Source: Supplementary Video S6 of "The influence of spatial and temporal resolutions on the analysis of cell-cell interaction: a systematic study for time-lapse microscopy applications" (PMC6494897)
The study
The authors use simulated videos and real co-cultures on microfluidic chips to test how pixel size and frame rate affect automatic cell tracking and the measures of cell motion and cell-cell interaction derived from it.

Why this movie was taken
It is one of six regions of interest (S6-S11) cropped from the control experiment, for comparison with a treated case. Human HER2+ breast cancer cells (BT474) and immune cells (PBMCs from healthy donors), seeded at about 1:10, are embedded in a 3D collagen I gel in a microchamber. Cells are unlabelled; this is greyscale transmitted light, single panel. Each crop is centred on one target (cancer) cell. Images were taken every 20 s for 3 h at 0.454 µm per pixel, so the field is about 137 µm wide. The file has 541 frames, which fits 3 h, but only about half are distinct, so the true interval between distinct images is unsure. No clock or scale bar is visible.

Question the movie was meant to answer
How do immune cells move around the central target cell, and how long does each stay near it, in the control condition?

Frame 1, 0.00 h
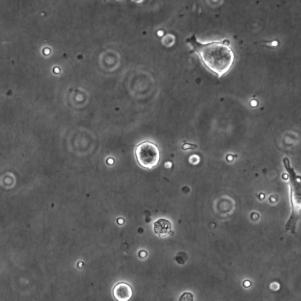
This is a small tumour-immune neighbourhood in three dimensions: HER2+ BT474 breast cancer cells and donor PBMCs, a mix of T, B and NK lymphocytes and monocytes, share a collagen I gel. In other work, lymphocytes crawl in an amoeboid way: actin polymerises at the front while myosin contracts the rear, or uropod, giving an actin flow that propels the cell (PMC13503823). Antigen-receptor engagement can give T cells a stop signal and longer dwell (PMC6277866), so time spent near a cancer cell is a possible readout of recognition. Without treatment, the movie should show baseline search and contact.

At the start, the central target, probably a BT474 cell, is rounded and smooth-edged, with no blebs to suggest dying. A larger cell above it is anchored by a broad protrusion; another control crop of the same field is centred on it, so the authors probably count it as a cancer cell too. A spindle-shaped cell at the right edge stays uncertain without labels. Most of the small, refractile cells, presumably immune, are round, but one just right of the target is drawn out, and another beyond the large cell trails a thin tail, suggesting polarisation for migration. Several sit near the target, none clearly attached. Ringed, blurred cells lie at other depths, so closeness in this projection need not mean contact. The granular cell below could be a stressed cancer cell or a monocyte.

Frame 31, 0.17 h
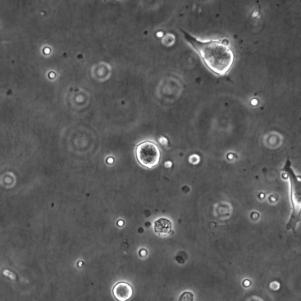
One immune cell has found the target: the drawn-out cell to its right shortened, shifted back and forth for several minutes, then closed the gap in the last few minutes and now abuts the target's upper right edge. Its net displacement is about 12 µm, and it changed shape repeatedly, which fits amoeboid crawling, probably cycles of actin-driven extension and myosin-driven contraction. The indirect path does not establish chemotaxis; contact could be chance, and overlap in depth remains possible. The target itself is unchanged.

Motility is uneven. The tailed cell beyond the large cell crawled away from its tail, as expected of a trailing uropod, but within two minutes turned sharply, left the field by about 0.09 h, reversed, and is back at the upper edge above the large cell by 0.17 h. One round cell to the left stretched, moved a few micrometres and rounded again. Blurred cells at other depths also moved, while most round cells stayed put, including one beside the target, perhaps resting or trapped.

The large cell has lengthened its protrusion by roughly 4–5 µm into a taper while its opposite point rounded up, suggesting slower, adhesion-based polarisation along the collagen.

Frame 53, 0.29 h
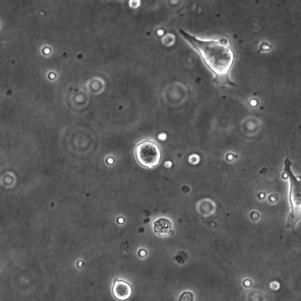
The immune cell's visit to the target was probably brief: it pressed against the upper right edge, changing shape for a few minutes, then rounded up and backed off by about 1–2 µm. It remains near, but a durable synapse now looks unlikely. The target kept its smooth outline, so the visit had no visible effect.

The returning tailed cell crawled in from the field's upper edge, approached the large cell to within a few micrometres, then turned and left. Its lobed, changing shape and roughly 28 µm path fit amoeboid search without arrest. The small cell right of the target stretched briefly and rounded again with little net movement, perhaps a failed attempt to polarise. Blurred cells at other depths also kept moving.

My earlier reading of the large cell as polarising one way needs correcting: its rounded pole has steadily spread a thin, spiked fan about 5 µm long while the opposite taper persists. Actin polymerisation and new matrix adhesions probably drive this bipolar spreading.

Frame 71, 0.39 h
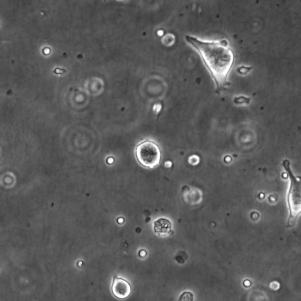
The immune cell that visited the target has now left it: it shifted shape near the upper right edge for a few minutes, then crawled about 10 µm away, trailing a thin tail toward the target. That looks like a uropod, with myosin contraction probably pulling the rear free. The visit therefore ended in detachment, not durable arrest, and the target's outline is unchanged. The small round cell at its lower right stays put, so proximity there may simply reflect immobility.

Two immune cells now lie near the large cell's lower half. One crawled in over about 14 µm with repeated shape changes; the other stayed round, then elongated and moved roughly 5 µm late on. A small cell far to the left polarised just as abruptly, so a shared cue from the large cell is not needed.

My bipolar-spreading reading needs revising: the large cell's long taper has retracted about 4 µm and its fan has narrowed to a point, suggesting a shift from spreading to contraction and adhesion turnover.

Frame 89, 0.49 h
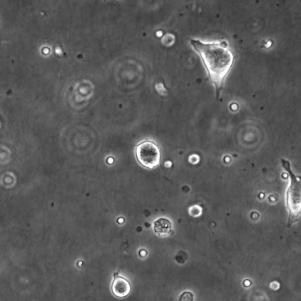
The immune cells are still searching and making brief contacts. The immune cell beside the large cell reached its flank, lay flattened along it for about two minutes, then crept around and left. Its roughly 24 µm path, with constant shape change, fits amoeboid crawling, probably scanning without sustained receptor engagement, though it may have passed at another depth. Its companion below instead wandered a few micrometres, rounded and stopped, so crawling and pausing can alternate without contact.

The target's earlier visitor crawled farther away, rounded up for several minutes, then began elongating again. The target remains smooth, with the same immobile cell beside it. Below it, another round cell moved about 7 µm and came into focus, evidence of movement in depth too, while a far-left cell crawled up to another small cell.

The large cell's long taper retracted another 3 µm while its opposite pole drew out a thin process about 4 µm longer. That suggests redistributed adhesion and protrusion, not the overall contraction I inferred earlier.

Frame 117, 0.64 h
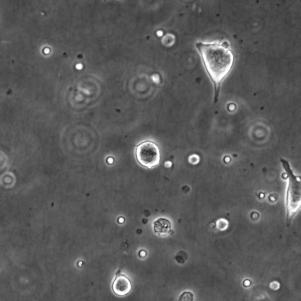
Immune search continues around the target, but no cell newly reaches it. Its former visitor stayed nearly in place for about five minutes, alternately round and slightly stretched, then crawled roughly 5 µm farther away, so there is no sign of return. The target remains smooth, still flanked by the same stationary small cell.

The other crawlers run and stop out of phase. The far-left cell left its small neighbour, covered over 10 µm in about three minutes, then rounded up. The cell below the target stretched repeatedly along a curved path and ended about 14 µm away, round again. The cell that had scanned the large cell's flank left the field at roughly 4 µm/min. This staggering suggests each cell's own actomyosin polarity switches on and off, though local collagen pores could also halt them.

The large cell's upper taper retracted another 2 µm and its lower body narrowed, exposing a longer thin process whose tip advanced only about 1 µm. Contraction behind an anchored tip probably explains most of this.

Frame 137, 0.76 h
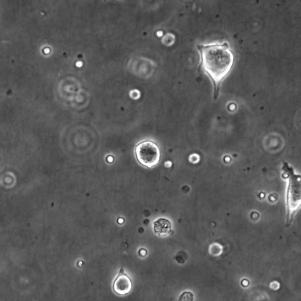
Immune search continues without a new contact on the target, but its former visitor restarts and comes partway back. It crossed, changing shape, over a ringed cell at another depth, made about 12 µm net in five minutes or so, then emerged round and stopped. It is now about 7 µm closer to the target, yet still roughly 20 µm from its edge, so halting there gives no evidence of directed recruitment. The ringed cell meanwhile moved about 8 µm the other way, so they probably just passed each other.

The crawler below the target ended its pause, briefly losing its compact outline and then moving roughly 12 µm farther away while staying nearly round. That suggests migration by short, shallow protrusions, or by an extension hidden in depth. The target and its small neighbour did not change.

The large cell's lower process shortened by 1–2 µm and its side became more concave, so my anchored-tip explanation needs softening: that adhesion is probably slipping or turning over. The spindle cell's upper tip also drew back and became ragged, consistent with local retraction.

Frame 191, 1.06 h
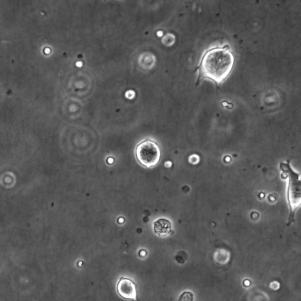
Immune cells keep searching, but the target gains no new contact: its outline and stationary small neighbour are unchanged, and the former visitor remains round and paused roughly 20 µm above it. The crawler below loops out of focus and partly back, tracing about 30 µm for a net shift near 4 µm. Its earlier 12 µm departure was therefore not the start of persistent travel. By contrast, a blurred cell at another depth moves fairly steadily for about 20 µm net, staying below and to the right of the large cell, so persistence differs between cells. The small cell below the large cell stays round for most of the interval, then elongates, probably restarting actomyosin polarity.

The large cell loses its lower process, about 7 µm long, and draws in its upper corners, supporting adhesion release with contraction. A thin side process lengthens as this happens, either a new protrusion or a retraction fibre. Near the bottom, a teardrop-shaped cell loses its upper point, forms one on the opposite side and shifts 2–3 µm that way, suggesting reversed polarity.

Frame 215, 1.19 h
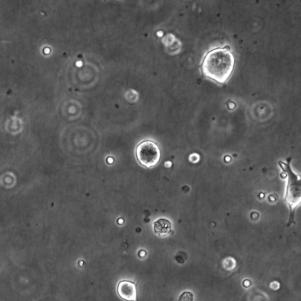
The target stays uncontacted while immune search turns markedly three-dimensional: its outline and stationary neighbour are unchanged. The former visitor, paused above it, starts changing shape near 1.14 h, then becomes ring-like with only 1–2 µm of lateral shift, so it is probably crawling in depth rather than resuming an approach. A ringed cell travels roughly 29 µm in eight minutes, looping around two small stationary cells. It may be scanning them or passing at another depth, but it does not arrest. The crawler below the target curves in and out of focus, again with little net displacement, and another cell enters at the far left.

The small cell below the large cell stretches, compacts, stretches again, then rounds after about 2–3 µm. Polarity was therefore only briefly restarted.

The large cell's thin side process shortens and disappears, making a retraction fibre more likely than a new protrusion. The cell rounds further, its concave lower side straightening, which fits continued adhesion release under cortical tension. The spindle cell's previously retracted upper end regrows a thin prong, so it is protruding again locally.

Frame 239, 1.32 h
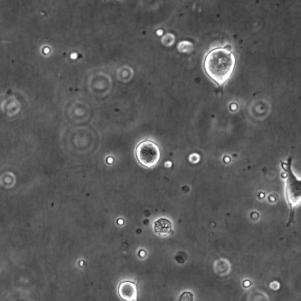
Immune search continues, and the target's former visitor now retreats: it briefly loses its compact outline, becomes more blurred and ring-like, and ends about 10 µm farther away. The target and its still neighbour are unchanged, so the visitor's partial return led to no second contact.

The cell that had looped around the two small stationary cells separates from the one it overlapped, rounds and sharpens in focus, partly doubles back, then elongates roughly 5 µm from the large cell. At most this was a brief scan; probably its polarity collapsed and re-formed in a new direction. A bright, round cell to the left abruptly elongates near 1.30 h and moves about 4 µm after staying put, so not every resting cell is permanently trapped.

The large cell's lower corner sharpens into a taper, with a faint thread beyond it. That interrupts the rounding I described and suggests renewed local protrusion or a tethered adhesion under tension. The spindle cell keeps its regrown upper prong beside a second, looped one, so both protrusions are probably still anchored.

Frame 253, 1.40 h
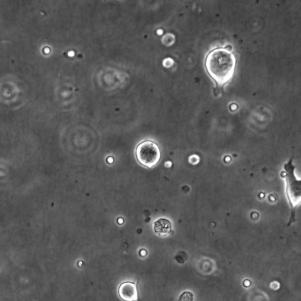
Immune search stays active, but the target gains no visitor; its outline and stationary neighbour are unchanged. The elongated immune cell near the large cell does not engage it: it turns away, passes close by the nearer of the two small stationary cells without slowing, then rounds up by about 1.37 h and keeps shifting, covering roughly 10 µm overall. This takes it about 9 µm nearer the target, yet it is still some 40 µm off, so recruitment cannot be inferred. It moved while nearly round, so its protrusions are probably short.

The former visitor, having retreated from above the target, now overlaps a larger-ringed cell moving toward it. Their unequal rings imply different depths, so they are probably crossing rather than touching. Other cells out of focus travel about 7–10 µm, and one leaves at the left edge.

The large cell pushes a broad lobe about 4–5 µm long from its lower taper, where I had seen a thread. This favours renewed protrusion over a merely tethered adhesion, whether actin-driven or a pressure-driven bleb.

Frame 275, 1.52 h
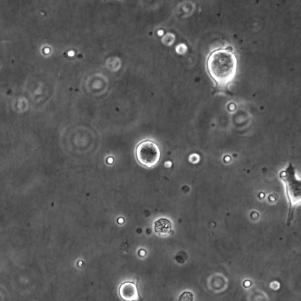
The immune cells keep scanning, but not the target. The small crawler that had been approaching it reverses, crosses roughly 10 µm to one of the two stationary small cells, flattens against or over it for about four minutes, then reappears round on the far side and moves off. It ends nearly 9 µm from its start and about 8 µm farther from the target, so its earlier approach was just one leg of a wandering path. The pause could be a brief immune–immune contact, or passage at a slightly different depth; the stationary cell does not follow.

The two ringed cells above the target separate, as expected if they were crossing at different depths. The smaller, probably the target's former visitor, runs about 14 µm away and then doubles back. The target and its still neighbour are unchanged.

The large cell's lower lobe neither retracts nor detaches, but widens to about twice its breadth as the taper becomes blunter. Blebs usually stop growing within 10–30 s and retract over 1–2 min (PMC4632591), so this favours actin-driven spreading, probably with new collagen adhesions.

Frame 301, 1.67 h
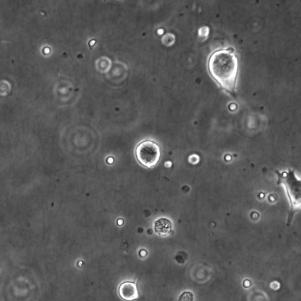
Immune search again bypasses the target, whose outline and still neighbour are unchanged. Restarts can be abrupt: the bright cell at upper left that had elongated near 1.30 h sits still until about 1.62 h, then runs roughly 10 µm in the last few minutes, probably as actomyosin polarity re-forms. No cell is seen touching it first. The crawler that left the two stationary cells travels about 12 µm to just above the large cell, briefly dimming as if changing depth, and turns angular without reaching it.

The two ringed cells above the target overlap again, swap sides and stay adjacent. Their unequal rings still suggest different depths. The smaller one, probably the target's former visitor, settles in one spot from about 1.6 h while the larger moves around it.

The large cell's broad lobe gives way by 1.62 h to a sharp taper, making it teardrop-shaped. That fits actin-driven protrusion consolidating around a few collagen adhesions under tension, rather than continued broad spreading. Its tip points toward a small stationary cell but does not clearly touch it. The spindle cell withdraws its upper prong while extending a side spike, probably redirecting protrusion.

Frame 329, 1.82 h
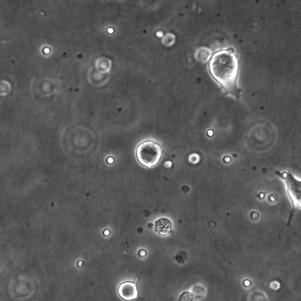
The immune cell resting beyond the large cell's tip abruptly restarts: still round at 1.72 h, it spreads into a flat, lobed shape by 1.74 h, narrows, then compacts and rounds by 1.82 h. This roughly 15 µm run fits actin-driven protrusion followed by myosin contraction. It heads away from the large cell and toward the target, but stops well short, so recruitment is unproven.

The angular crawler rounds and moves about 10 µm to the large cell's flank, overlapping it from about 1.79 h. Its blurring, larger ring indicates a depth change, so contact is uncertain and arrest cannot yet be judged. Two other immune cells finish short runs and round up by about 1.74 h, again switching from crawling to rest.

The probable former visitor stays put at another depth, and the target's neighbour is unchanged. The target's right rim edges outward by about 1 µm, too little to interpret yet. The large cell's sharp tip becomes a broader, ragged foot, so the focused protrusion I described was short-lived; local spreading and adhesion turnover probably continue. The spindle cell's side spike persists as its upper edge becomes more concave.

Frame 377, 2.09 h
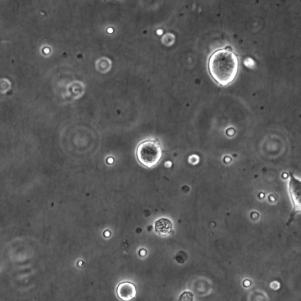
The immune cell at the large cell's flank kept crawling instead of arresting. It slid into overlap by 1.87 h, crossed the large cell's outline while changing from a ring to a bright spot to a stretched form, and emerged on the far side by 2.09 h, about 21 µm along. It may have scanned the surface or passed above or below it, so contact remains unproven.

The large cell's foot sharpened into a taper, then withdrew about 6 µm, mostly by 1.96 h, probably by adhesion release and cortical contraction. Earlier retractions occurred without a visitor, so the overlap need not be the cause. The faint thread I saw beyond its tip remains as part of a broad arc, so it probably belongs to an out-of-focus cell.

The immune cell that had approached the target stretched twice, turned and rounded up about 9 µm farther away. The target, with no cell touching it but its still neighbour nearby, begins to change: from about 1.85 h its upper right rim thickens and turns ragged, and a fine spike shows on its right side by about 2.05 h, probably early protrusion. The ringed pair above has separated, which argues against lasting contact, and the spindle cell has withdrawn its side spike.

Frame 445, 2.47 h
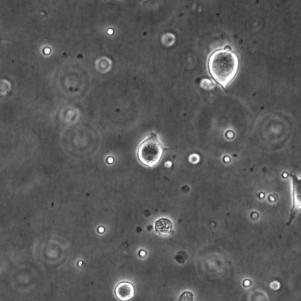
The target's own change becomes unmistakable. From about 2.2 h its ragged upper edge draws out into a peaked lobe about 2–3 µm high and the fine spike on its right side lengthens, so it is probably extending actin-driven protrusions into the collagen. No immune cell reached it first, and its small neighbour and the probable former visitor stay put, so this looks like its own spreading.

The crawler that crossed the large cell does not leave. It abuts the right flank by 2.22 h, backs off about 6 µm and blurs, returns by 2.34 h, then rounds the tip and lies against the opposite side at 2.47 h. Repeated return suggests weak, renewed engagement or guidance along nearby collagen; depth still leaves contact unproven. The large cell's tip re-sharpens meanwhile, possibly by coincidence.

A bright cell near the top, still since the start beside another stationary cell, abruptly polarises at about 2.36 h and runs about 17 µm to the upper edge by 2.42 h. Long rest therefore need not mean death or permanent trapping.

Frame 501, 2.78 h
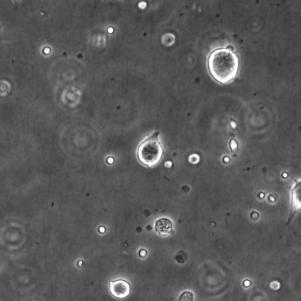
The crawler finally leaves the large cell and makes a probable immune–immune contact. It rounds the tip by 2.52 h, lingers there in lobed form, and has detached by 2.62 h. It then travels about 18 µm to the small cell that had turned back from the target and rested since about 2.05 h. That cell responds early: at 2.63–2.64 h, while a gap of about 3 µm remains, it sharpens and extends a short process toward the crawler. The two overlap from about 2.68 h with several arms, and by 2.78 h two bright bodies lie about 4–5 µm to either side of the resting spot. Repolarisation before the bodies meet argues against simple pushing or passage at another depth; a short-range cue, an unseen fine protrusion or coincidence could explain it. Which body is which is uncertain.

The probable former visitor also restarts, near 2.51 h. Around 2.7 h it overlaps a resting cell at upper left while still blurred, and that cell does not react, as expected if they lie at different depths.

After the crawler left, the large cell's tip blunted by about 2 µm, probably through adhesion release. The target, still unvisited, narrows its upper lobe into a tilted point as its side spike fades, suggesting protrusion concentrating at one site. The spindle cell withdraws its upper end and broadens, while the bottom cell forms a new point and shifts about 2 µm toward it.

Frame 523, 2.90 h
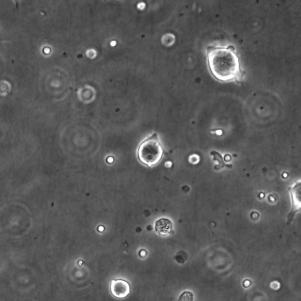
Both bodies from the immune–immune encounter are now crawling, which strengthens the view that the resting cell was mobilised, though contact as the cause remains unproven. One stretches with a trailing tail, turns, rounds and ends with a thin process, following a path of about 20 µm for a net shift near 8 µm. The other reaches a second, stationary small cell by 2.80 h, spreads arms over its upper side, then creeps around its left and lower sides before flattening into a branched form. It stays close for about six minutes, suggesting adhesion or surface scanning, but this partner does not leave.

A similar event follows at upper left. The probable former visitor of the target sharpens in focus and meets the bright cell that had rested there since about 1.74 h. As they overlap near 2.79 h, the resting cell deforms within one frame, slips around the visitor's edge and runs about 7 µm, rounding up by about 2.86 h. Earlier overlap at another depth drew no such response, so true contact may matter, by pushing or by signalling.

The large cell withdraws its lower point as a ragged foot grows at the lower right and its upper left edge spreads into a corner. Protrusion and adhesion are probably shifting sites. The target keeps its slightly blunted upper peak, still without a new visitor.

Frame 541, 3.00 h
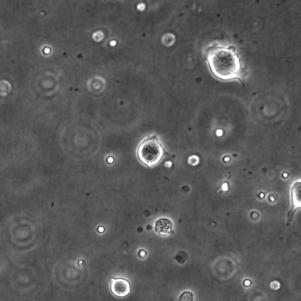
The branched immune cell ends its visit to the second stationary cell. It gathers into a compact body by 2.92 h, slides beneath its partner, then crawls away with a trailing process still reaching back at 2.97 h. By 3.00 h it is compact, about 12 µm from its start, with a small remnant behind. This fits a last adhesion at the uropod, probably freed by myosin contraction. The encounter lasted about ten minutes and the partner stayed put, so contact alone does not reliably mobilise a resting cell. The other mobilised cell withdrew its process and rounded up by 2.93 h.

At upper left, the target's probable former visitor blurs and refocuses over roughly 9 µm net. It passes close to the cell that had just run and stopped, without arrest, and this time that cell stays put. The large cell sharpens its lower right foot and keeps a ragged upper left edge, still protruding locally. The target's peak flattens slightly while a small point shows low on its right side, with no visitor.

Across this control movie, immune cells search and scan, but the target's only apparent visit was brief; its lasting neighbour was simply immobile.

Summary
Unlabelled immune cells search a collagen gel around largely stationary cancer cells. Their crawling alternates between elongated runs and round pauses, fitting cycles of actin protrusion and myosin contraction, though neither was imaged. One immune cell reached the central target at about 0.16 h, lay against its edge until about 0.28 h, and was some 12 µm away by 0.39 h. That same cell came partway back, paused about 20 µm from the target until about 1.14 h, then retreated by 1.32 h without a second contact. Another crawler passed over or along the large cell from 1.8 to 2.1 h, revisited it until about 2.6 h, then met another immune cell. The large cell lost its upper taper and lower process, rounded up by 2.09 h and had a new foot by 3.00 h, moving only a few micrometres overall. This suggests adhesion turnover without effective migration. The target stayed smooth until about 1.8 h, then roughened and raised a persistent upper peak. It showed no blebbing or other clear sign of death.

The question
Partly answered. Immune cells moved intermittently, turned often and showed no consistent bias toward the target. The only apparent visit lasted about 7–8 minutes at the edge (0.16–0.28 h), or 11–12 minutes counting the time within about 1–2 µm (to about 0.35 h), ending in detachment. The small neighbour at the target's lower right stayed for all 3 h without shifting by a micrometre, so its immobility makes this weak evidence of engagement.

The large cell, on which another control crop is centred, kept one crawler at or near it for about 50 minutes (1.75–2.6 h), with a short separation. Dwell in this control therefore varies widely between cells. Frame timing looks sound, since every frame differs from the last. Depth overlap limits every contact, and the visitor's identity after about 1.4 h, when it crosses another out-of-focus cell, is probable rather than certain.

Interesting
First, immune–immune encounters may mobilise resting cells. Near 2.64 h a resting cell extended a process toward an approaching crawler just before they met, and both then moved; at 2.79 h a second resting cell ran as a crawler overlapped it in focus. Another contacted partner stayed put, and overlap at a different depth gave no response. Confidence is low to moderate, because resting cells also restarted with no immune cell seen arriving (about 1.62, 1.68 and 2.36 h). Tracking labelled cells in 3D, comparing restart rates after contact with matched isolated cells, would test this.

Second, some small cells never travel while others switch repeatedly between runs and stops, and one rested for over 2.3 h before running. The difference is clear; its cause is not. Subset, viability or collagen confinement could explain it. Subset markers, a death dye and collagen reflection imaging would separate these, and would show which long "contacts" are merely immobile neighbours.

Third, the target's rim changed from about 1.85 h and grew a peak by 2.3 h, with no visible visit for well over an hour beforehand. Confidence in the shape change is high, but moderate that it is actin-driven spreading. An actin reporter, with Arp2/3 or integrin inhibition and cultures lacking PBMCs, would test protrusion, adhesion and any soluble immune influence.

